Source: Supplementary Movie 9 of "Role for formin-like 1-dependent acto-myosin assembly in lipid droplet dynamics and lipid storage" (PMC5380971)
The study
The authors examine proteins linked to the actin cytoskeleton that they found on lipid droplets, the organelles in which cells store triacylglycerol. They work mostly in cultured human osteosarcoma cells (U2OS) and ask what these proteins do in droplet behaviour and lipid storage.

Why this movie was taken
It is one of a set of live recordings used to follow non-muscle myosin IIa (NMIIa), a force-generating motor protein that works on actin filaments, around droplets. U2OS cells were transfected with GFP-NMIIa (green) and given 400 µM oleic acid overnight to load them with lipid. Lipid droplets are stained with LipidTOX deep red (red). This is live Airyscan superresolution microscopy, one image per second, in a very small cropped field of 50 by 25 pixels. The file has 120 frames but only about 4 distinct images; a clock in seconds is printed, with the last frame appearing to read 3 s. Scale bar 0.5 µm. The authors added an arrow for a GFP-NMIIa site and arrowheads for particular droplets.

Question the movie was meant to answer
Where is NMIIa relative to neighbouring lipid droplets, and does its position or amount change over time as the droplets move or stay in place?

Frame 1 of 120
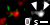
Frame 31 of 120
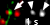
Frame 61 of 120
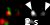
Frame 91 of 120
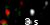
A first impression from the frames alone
Continuous lipid signal with a faint end lobe becomes two droplets within one second, with NMIIa strongest in the gap. Seen: at 0 s LipidTOX runs unbroken from the bright droplet through a dim, narrowing stretch to a faint lobe. At 1 s a compact droplet sits where the lobe was, the bridge is gone, and the strongest NMIIa signal of the recording fills part of the gap. The two nearby 0 s NMIIa patches have left their places. Inference: preassembled NMIIa may have converged as a lipid neck broke or as two touching droplets parted. Established knowledge: the force needed to neck a droplet scales with monolayer tension times neck size, so a few motor filaments could more plausibly separate docked droplets, or finish an already thin neck, than cut a round droplet. Fission of a mature droplet by actomyosin would be unusual. The order of NMIIa arrival and separation is unresolved, and blur could create the bridge.

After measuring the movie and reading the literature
Myosin beside two parting lipid droplets, already published
In one event, between two images one second apart, a fat-droplet signal that looked continuous becomes two separate spots with a bright patch of the motor protein myosin against one of them; the paper already shows this same event as droplets coming apart, and the images cannot show whether one droplet was cut in two.

This is one event, and it is the published one. No test that could separate undocking from fission (photobleaching, depth series, faster imaging, myosin inhibition of such events) can be run on its four images, and the indirect tests I made do not settle it.

What is seen: at 0 s lipid stain runs unbroken from a bright droplet through a dim shoulder to a faint lobe. At 1 s a compact droplet occupies the lobe's position, the line between the droplets falls to zero, and GFP-NMIIa reaches the highest value of the recording.

Details differ from the first reading. The signal dips beside the lobe, and the authors' arrowhead names the shoulder, not the lobe, as the left droplet. NMIIa at 1 s sits on that droplet's inner edge, not mid-gap, and joins a strand leading elsewhere. Only one of two earlier patches has vacated its place, and together they hold about two thirds of the later blob's signal. Extra NMIIa arriving, perhaps from another depth, is an inference.

I favour separate droplets moving apart and through focus. The isolated left droplet brightens by half between 1 and 2 s while the right one fades almost entirely by 3 s, and in one Movie 10 pair the joined signal disappears, returns and disappears again. Against this, touching droplets in Movie 7 look less joined than this pair, and at equal spot number an elongated shoulder fits slightly better than droplet-sized spots (residual 7.6 against 8.1). A neck, or motion during the scan, therefore stays possible. Joined lipid parting beside a labelled focus appears in 3 of 5 other movies opened, with NMIIa in one of them.

The source paper prints these images as Fig. 4e and counts 136 NMIIa-video events, about half NMIIa-positive; in about one third of positive sites NMIIa appears only during dissociation. In the peer review file the authors avoid 'fission' because they cannot be sure of it for the smallest droplets, and the Discussion allows that the structure prevents reassociation. The first reader's caution was sound and already on record.

My odds: undocking 68%, projection with a passing filament 16%, neck breakage or fission 10%, spacer alone 6%. Myosin-driven severing is documented for Golgi carriers; my searches found no direct case for mature lipid droplets. Nothing in the observation is new, and interest is low.

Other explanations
1. FISSION of one droplet or breakage of a thin neck, with NMIIa taking part (about 10%). For: no valley between shoulder and main body, elongated shoulder in the free fit, more joined than Movie 7 pairs, lobe position matching the later droplet, and near-equal summed red at 0 and 1 s (7578, 7604). Against: the sum is 4663 at 2 s and pixels are clipped; joined signal also comes and goes in Movie 10; the authors decline the word fission. Untested here.

2. PURE PROJECTION or motion during the scan, never docked, with an unrelated NMIIa filament entering the plane (about 16%). For: large brightness changes of both droplets, a filament-like strand and doubled field GFP in the same image. Against: the authors count NMIIa at about half of 136 dissociations, which does not vouch for this event. Untested here.

3. NMIIa as a SPACER preventing re-docking, as the whole explanation (about 6%). For: about one third of NMIIa-positive sites gain it during dissociation, and the authors discuss this role. Against: no re-docking attempt is seen here. Untested.

Convergence of the two 0 s patches as sole source: not supported (2043 against 3256; 1 of 2 places still occupied).

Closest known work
NEAREST: PMC5380971 (source; opened). Same event, same proteins, reported as LD dissociation. Left as new: nothing in the observation; only the caveats that the right droplet fades, probably by focus, and that NMIIa sits on one droplet's edge.
PMC5665954 (opened, passages): myosin II, RAB6 and KIF20A at Golgi fission hotspots, with blebbistatin leaving unsevered tubes; same motor family, but bilayer carriers and perturbation-tested fission.
PMC5498032 (opened, passages): zebrafish lipid-droplet distribution depends on Myosin-1, not Myosin-2; positioning, not pairwise separation.
PMC4895713 and PMC5974351 (not opened, abstract openings only): myosin forces in fungal organelle positioning; nanofibril networks dividing synthetic aqueous droplets.
Searches returned no direct evidence of actomyosin cutting a mature lipid droplet; they cover open titles and abstracts only.

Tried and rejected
Summed red as lipid conservation: equal at 0 and 1 s, lost by 2 s, clipped pixels; rejected. Spot fitting to tell neck from separate droplets: inconclusive, as fits improve with each spot and free, elongated shapes fit slightly better at equal number (7.6 against 8.1). Valley ratio: inconclusive; Movie 7 pairs (0.30-0.55) are less joined than this one (0.75-1.0), a Movie 1 pair that stays together through the five time points gives 0.50-0.77, and Movie 10 alternates; endpoints were placed by hand. Convergence of the two NMIIa patches as sole source: rejected. Order of arrival: unresolved at one image per second.

